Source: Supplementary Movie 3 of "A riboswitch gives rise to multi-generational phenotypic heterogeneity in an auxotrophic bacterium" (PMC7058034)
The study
Lactococcus lactis MG1363 cannot make its own methionine and must import it, through a high-affinity transporter encoded by the met operon or a low-affinity transporter, BcaP. The authors study how expression of the high-affinity transporter depends on the methionine available, in single cells and in colonies.

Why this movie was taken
It is one of a set filmed at different methionine concentrations; this one is the high concentration, 1 mM. The strain is L. lactis Pmet-gfp, otherwise wild type, with the met promoter driving GFP. Cells were washed and spotted on a thin agarose layer of chemically defined medium at 30 °C. Single panel: overlay of phase contrast (grey; cells look dark) and GFP (green; brighter means more met promoter activity). According to the methods, time-lapse images were taken every 10 min for 20 h, with a 60x or 100x objective. No clock or scale bar is visible in the two frames checked.

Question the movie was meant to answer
How is met promoter activity distributed among cells and their descendants as they grow at 1 mM methionine, and does it change over time?

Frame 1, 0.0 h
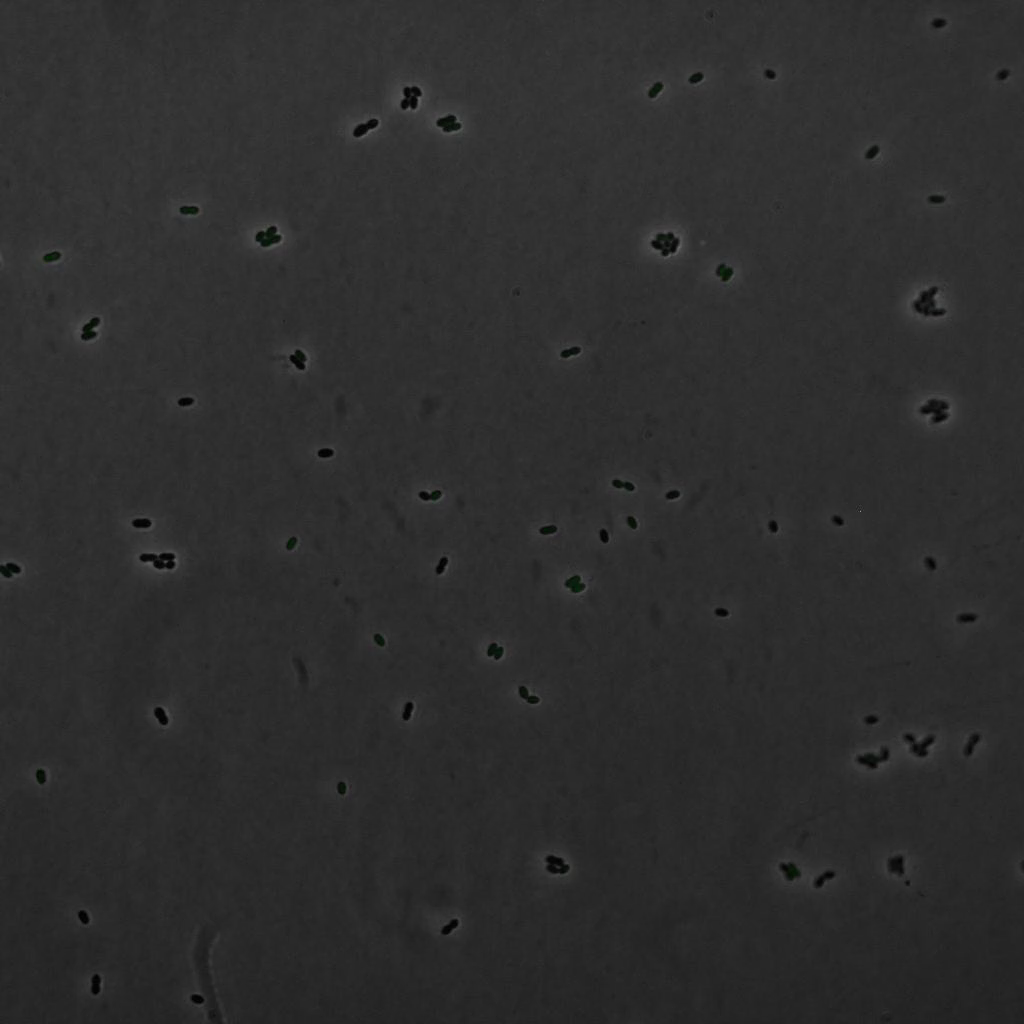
Lactococcus lactis MG1363 is an ovoid, chain-forming bacterium that cannot make methionine, so protein synthesis and growth depend on importing it. Two routes supply it: the high-affinity transporter encoded by the met operon, and the low-affinity BcaP, which prefers branched-chain amino acids. Wild-type growth saturates above about 0.125 mM methionine, whereas cells left with BcaP alone are still methionine-limited between 0.5 and 5 mM (PMC7375092). One millimolar is therefore plentiful for this strain, but not for BcaP on its own. In related bacteria, met genes are commonly switched on by methionine shortage, for example through T-box riboswitches that sense uncharged tRNA, so the simple expectation is that the met promoter stays low. The experiment asks whether every cell obeys, and whether lineages keep their expression state as they divide.

The population is at its founding stage: single cells, constricted pairs still joined at the septum, and clusters of up to about ten cells, well separated on the agarose. Met promoter activity is already uneven. Many cells show no visible GFP while a minority carry a weak signal, and a few pairs and clusters mix GFP-positive and dark cells, so neighbours differ despite sharing the same medium. Because GFP is usually long-lived, this signal probably reflects expression before spotting as much as present activity; growth will dilute it unless the promoter remains active. Cells toward one edge are out of focus, so their apparent lack of GFP is less certain.

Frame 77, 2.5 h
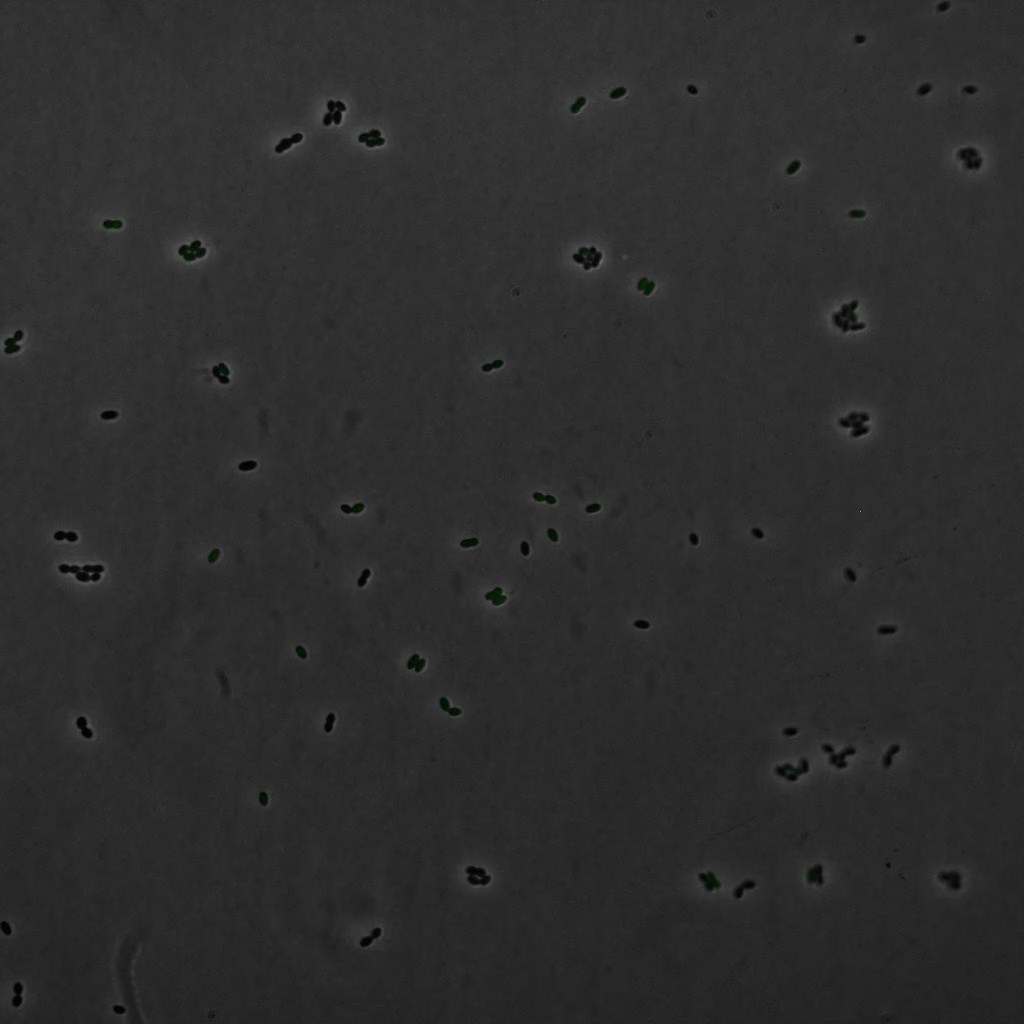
The population is still in lag: over 2.5 h most cells and clusters keep the same number and arrangement. Lactococci growing well in rich conditions typically double in about an hour or so, so these cells are probably still rebuilding energy metabolism and ribosome capacity after washing and transfer. With 1 mM methionine outside, a shortage of it is an unlikely brake. A few pairs show deeper constrictions or a bend at the septum, suggesting that divisions already under way are being completed.

The met promoter pattern is largely preserved. The same pairs and clusters remain GFP-positive, often beside dark neighbours, as expected when stable GFP is not being diluted by growth, so persistence does not yet show that the promoter is active. Some single cells and pairs look slightly brighter, which could mean modest new synthesis or GFP maturation. However, the field has shifted, bringing formerly edge-lying cells into better focus, so their newly visible signal is not secure evidence of induction.

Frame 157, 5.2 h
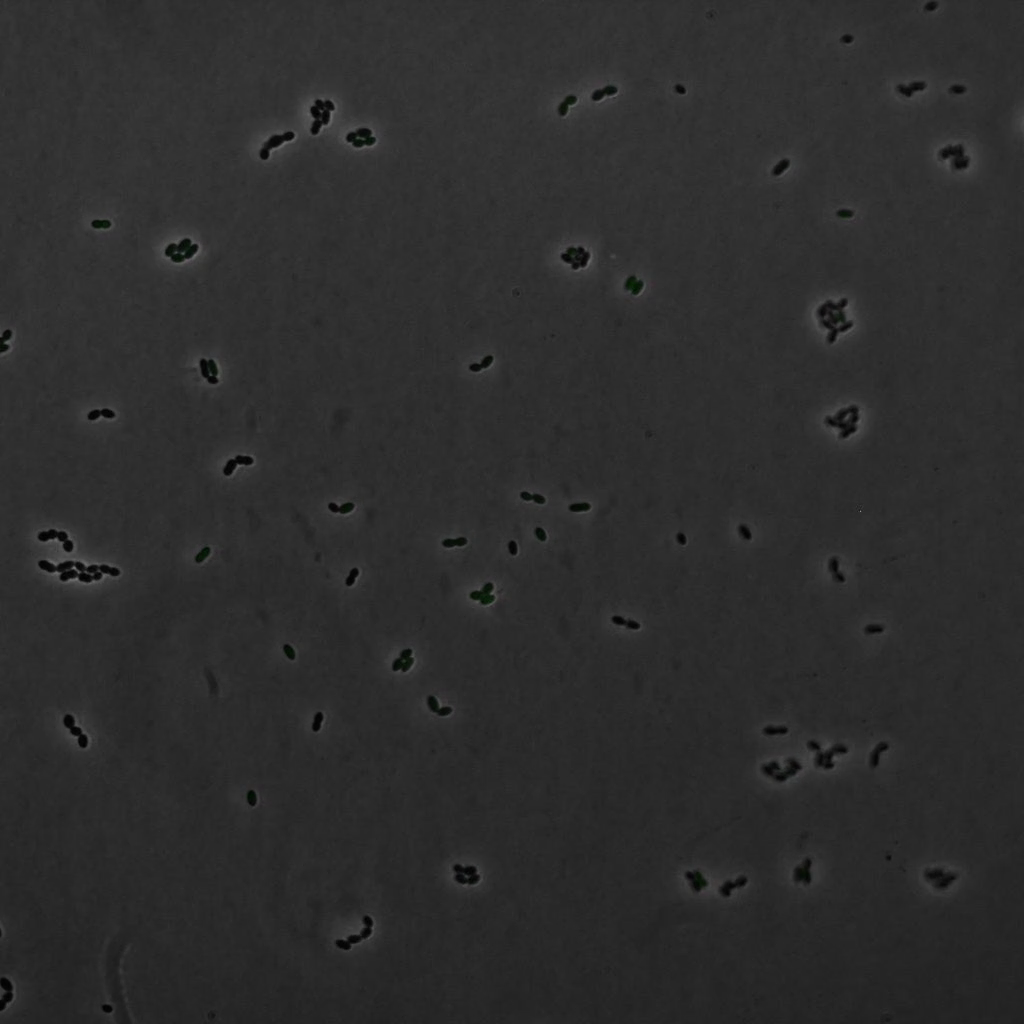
The population is leaving lag, but cell by cell. The clearest growth is in lineages without visible GFP: one dark single cell constricts by about 3.9 h, bends at its septum, and is a chain of about four by 5.2 h, while dark pairs and clusters elsewhere extend into longer chains. Daughters stay attached end to end, probably because septal wall is made faster than hydrolases such as AcmA cut it.

Most of the brighter GFP-positive cells only swell or elongate, and several pairs and small clusters keep their cell number and signal. Slow growth would itself retain old GFP, so this need not mean the met promoter is active. One weakly positive cell that became a constricted chain now looks dimmer, which fits dilution without much new synthesis. The link is imperfect, since some dark single cells also stay undivided. Perhaps GFP-positive cells entered the experiment in a more starved state; whether promoter state affects lag cannot be told here.

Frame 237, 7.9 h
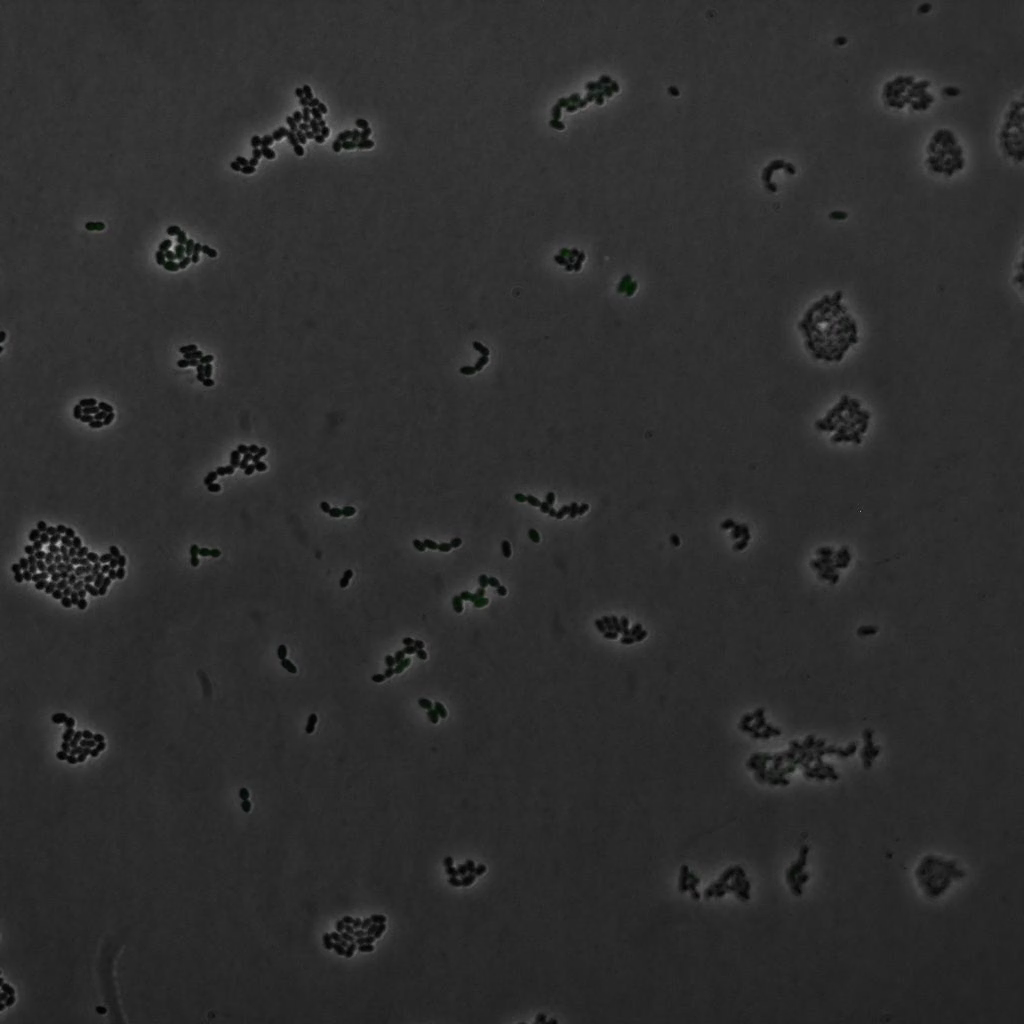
Much of the population is now growing exponentially, fastest in lineages that entered without visible GFP. Two neighbouring dark chains of about 17 cells in total bend, meet and fill in to a single-layer colony of roughly 65, about two doublings in 2.7 h. Because daughters stay attached, elongation probably makes the chains buckle and fold into compact patches. These cells evidently obtain enough methionine without visible met promoter activity. BcaP presumably contributes, but expression below the visible level, or transporter inherited from earlier generations, could also help, because BcaP alone is a poor methionine importer at 1 mM (PMC7375092).

Several GFP-positive cells were delayed rather than arrested. One single cell divides by about 6.5 h and reaches about four cells, still visibly positive; two others form pairs only by 7.4–7.9 h and look dim. In mixed clusters, the brightest cells remain large and apparently undivided beside dimmer, multiplying relatives, while the bright pair hardly grows. This favours dilution of inherited GFP, although slow residual synthesis could sustain the positive four-cell lineage. Some dark cells also remain undivided, so GFP alone does not predict lag.

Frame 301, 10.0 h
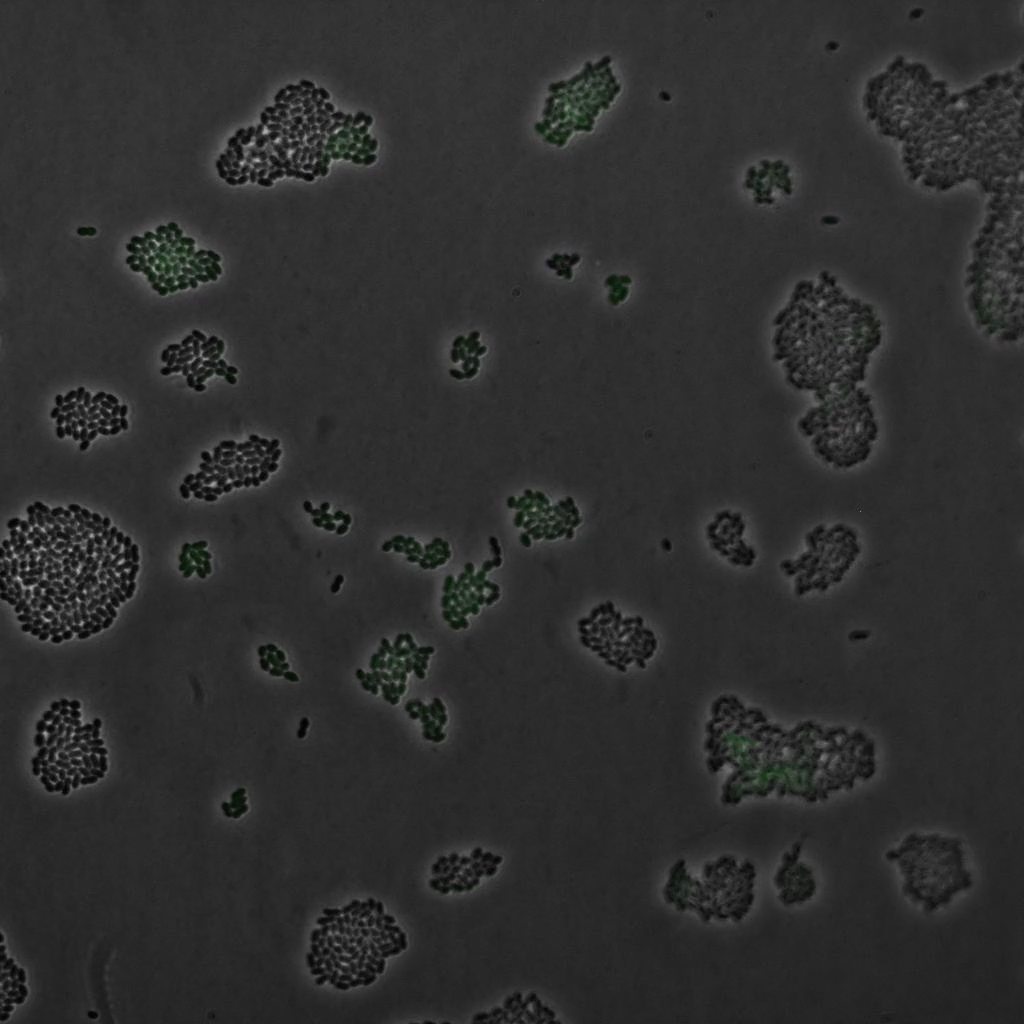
The met promoter is now clearly active in a subset of growing lineages, even with 1 mM methionine in the medium. One mixed cluster of about 20 cells grows to roughly 50 to 60 and brightens overall, and the positive four-cell lineage reaches about ten while also brightening. GFP over the field barely changed up to 8 h, while inherited protein was being diluted, and then rises about sixfold by 10.0 h as colony area not quite doubles, so new synthesis now outruns dilution.

Late-starting lineages that had become dim or almost dark also turn positive again, and in the well-focused area they trace back to founders that already carried GFP. Dark founders give dark colonies: the largest grows about two-and-a-half-fold and stays dark, which argues against a general change in imaging. The expression state therefore seems to be remembered through the lag and the first divisions, even when little GFP is left to show it.

Where a positive and a dark cluster meet, the boundary stays sharp. Cells sharing the same local methionine therefore keep different promoter states, and daughters mostly resemble their relatives. This suggests a heritable, switch-like state, perhaps set by chance variation in a scarce regulator such as a T-box RNA. Both types multiply at broadly similar rates, so expression carries no obvious growth cost. A pair that does not divide fails to brighten.

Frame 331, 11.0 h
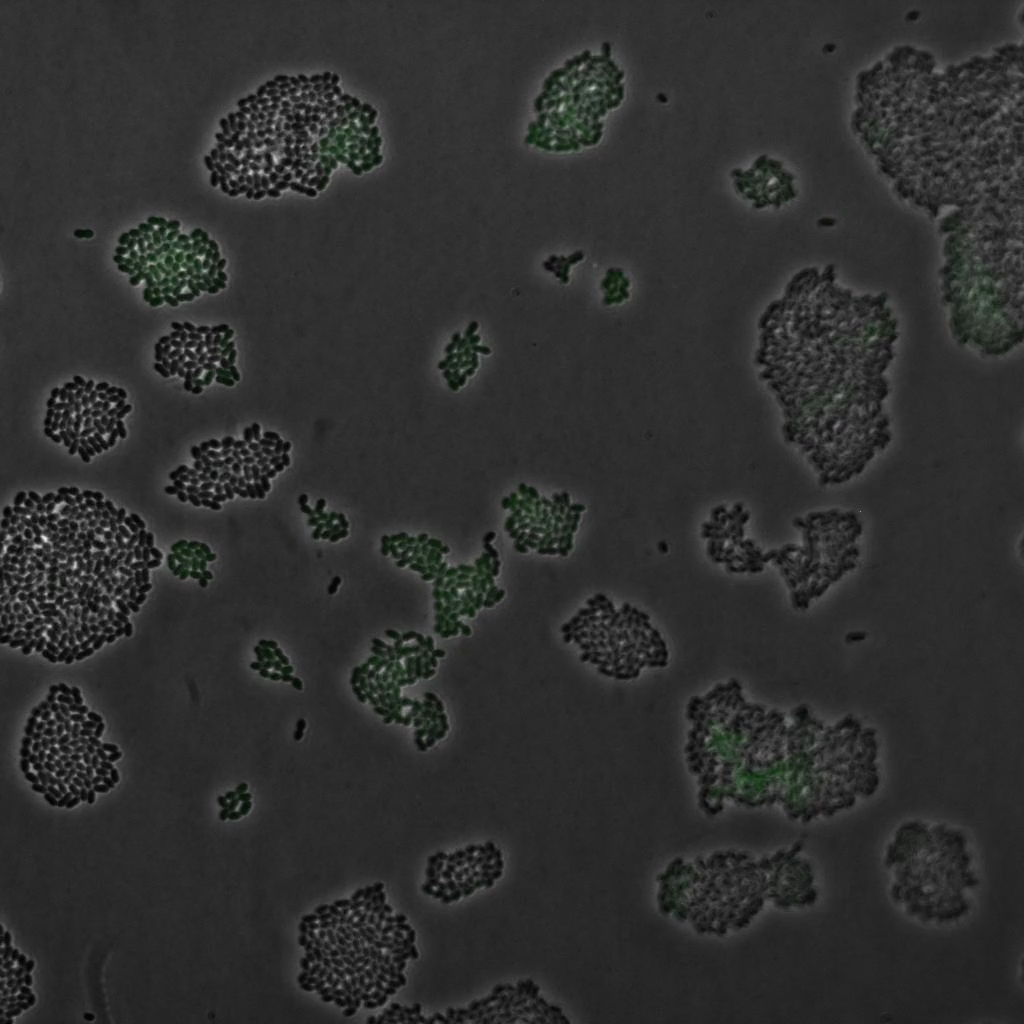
Met promoter states are spreading mainly through cell division, with one small group that may have switched on anew. Dark and GFP-positive colonies together expand by a bit over a third in this hour, and GFP in the field almost doubles, so positive lineages are still making it. The positive sector beside the dark cells enlarges behind a sharp border, and two positive clusters join into one patch, as expected if daughters inherit their mother's state. One mostly dark colony carries a band of positive cells along one edge. This is inheritance too: its founding cluster already held one GFP-positive cell among dark ones, and that cell's descendants stayed at this edge and brightened while the rest remained dark.

The better candidate for a switch lies in a large, out-of-focus colony. A handful of cells near the junction of two merged dark patches becomes visibly positive from about 10.2 h, although neither patch showed GFP in the preceding hours. The blur leaves a weakly positive ancestor possible.

Local methionine depletion is a poor explanation for the pattern: it should affect the largest, densest colonies first, yet the biggest well-focused one stays dark even where it approaches a small positive cluster. Many small clusters are positive because their founders were positive and left lag late, not because smallness switches the promoter on. Several isolated cells and pairs still have not divided.

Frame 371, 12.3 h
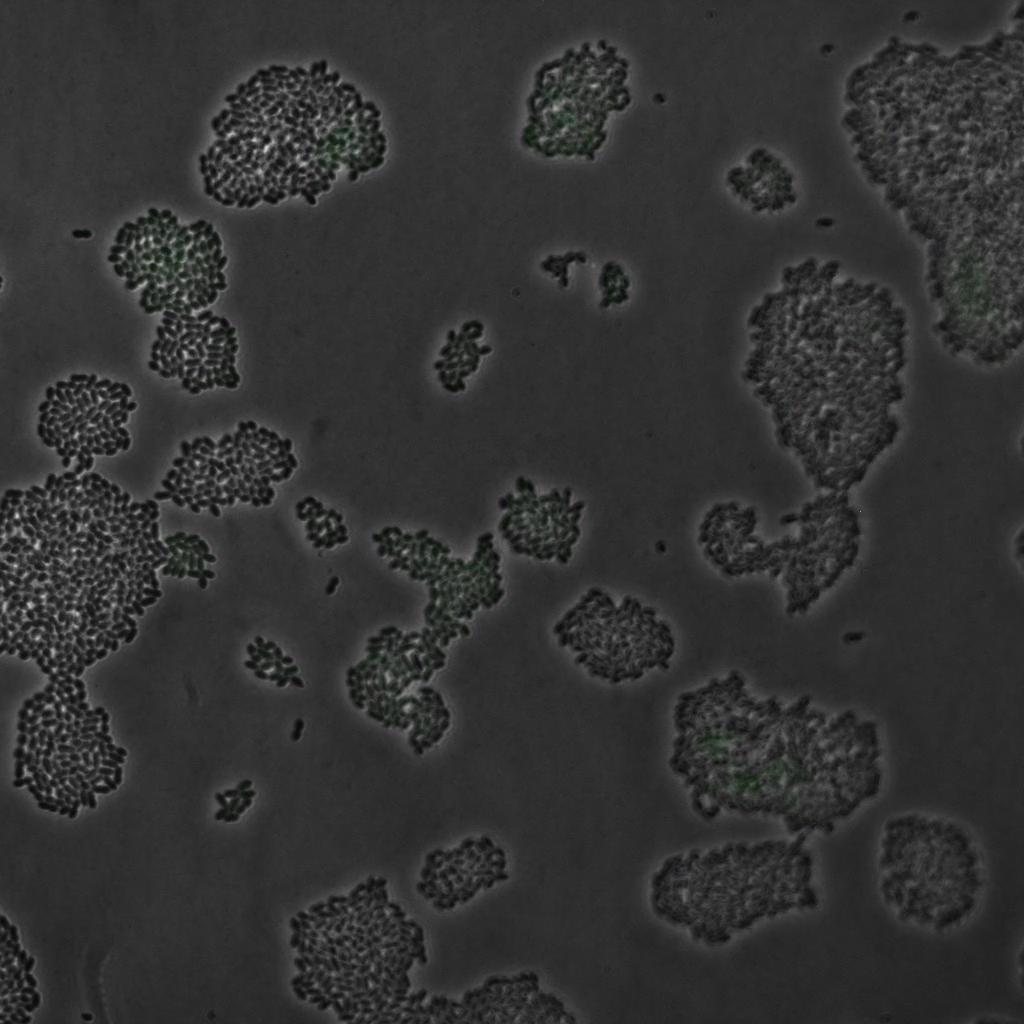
The population is running into a common limit: growth slows sharply, and GFP fluorescence falls in every positive lineage at once. Colonies enlarge by only about a fifth, mostly early in the interval, then barely change. GFP stops rising at 11.0–11.3 h and drops steeply from about 11.7 h; by 12.3 h the large mixed patch and the small positive cluster have each lost about two thirds of their signal, and the positive edge group fades from view.

That is too little growth for dilution to explain the loss. An undivided GFP-positive pair goes dark as well, after keeping most of its signal through 10 h of the same imaging, which makes bleaching alone unlikely and means that shutting off the met promoter would not suffice if the GFP is stable. Acidification is one candidate: *L. lactis* ferments sugar to lactic acid, cytoplasmic pH falls with it, and only deprotonated GFP fluoresces (PMC8719527). Yet in the companion movie at 0.025 mM methionine, colonies stop growing at a similar time and cell cover while their GFP continues to rise. Acid or arrest alone therefore need not darken cells; loss may show here because little new GFP is being made. Proteolysis, focus or exposure could also contribute.

Brightness is no longer a reliable measure of promoter activity. Residual signal still follows the old lineage pattern, and the large dark colony stays dark where it now touches the small positive cluster.

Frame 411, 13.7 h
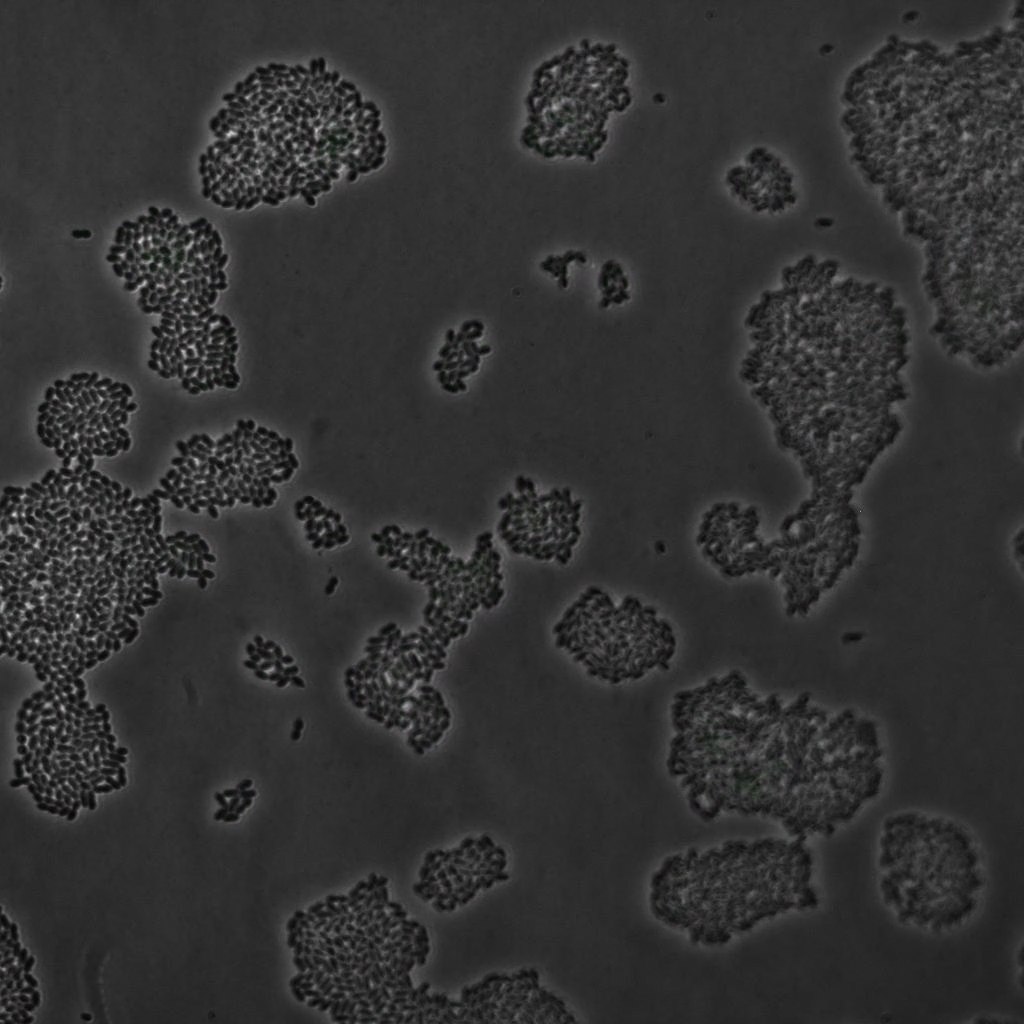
The population has entered stationary phase. Over 1.4 h colonies keep almost the same outlines and cell arrangement, gaining only 3–4% in area, and large patches, clusters of ten or so and undivided cells are all static. Because sparse and crowded groups stop together, the limit is probably shared through the agarose: lactic acid build-up or exhaustion of a common nutrient, rather than local crowding. Cells stay phase-dark, so there is no sign of widespread lysis.

GFP keeps falling in all positive lineages until more than nine tenths of the 11 h signal is gone, leaving only traces in the interiors of the formerly brightest patches. With growth stopped, dilution is essentially excluded. Falling cytoplasmic pH remains a possible cause, as does proteolysis, but neither follows from arrest alone, since arrested colonies at 0.025 mM methionine stay bright. A loss that outpaces halted GFP synthesis at high methionine would fit both cases. Bleaching is less likely alone, because non-growing positive cells kept most of their signal for hours under the same imaging.

The visible difference between lineages has nearly disappeared, but this does not show that they have converged on an off state; their promoter states are simply no longer readable.

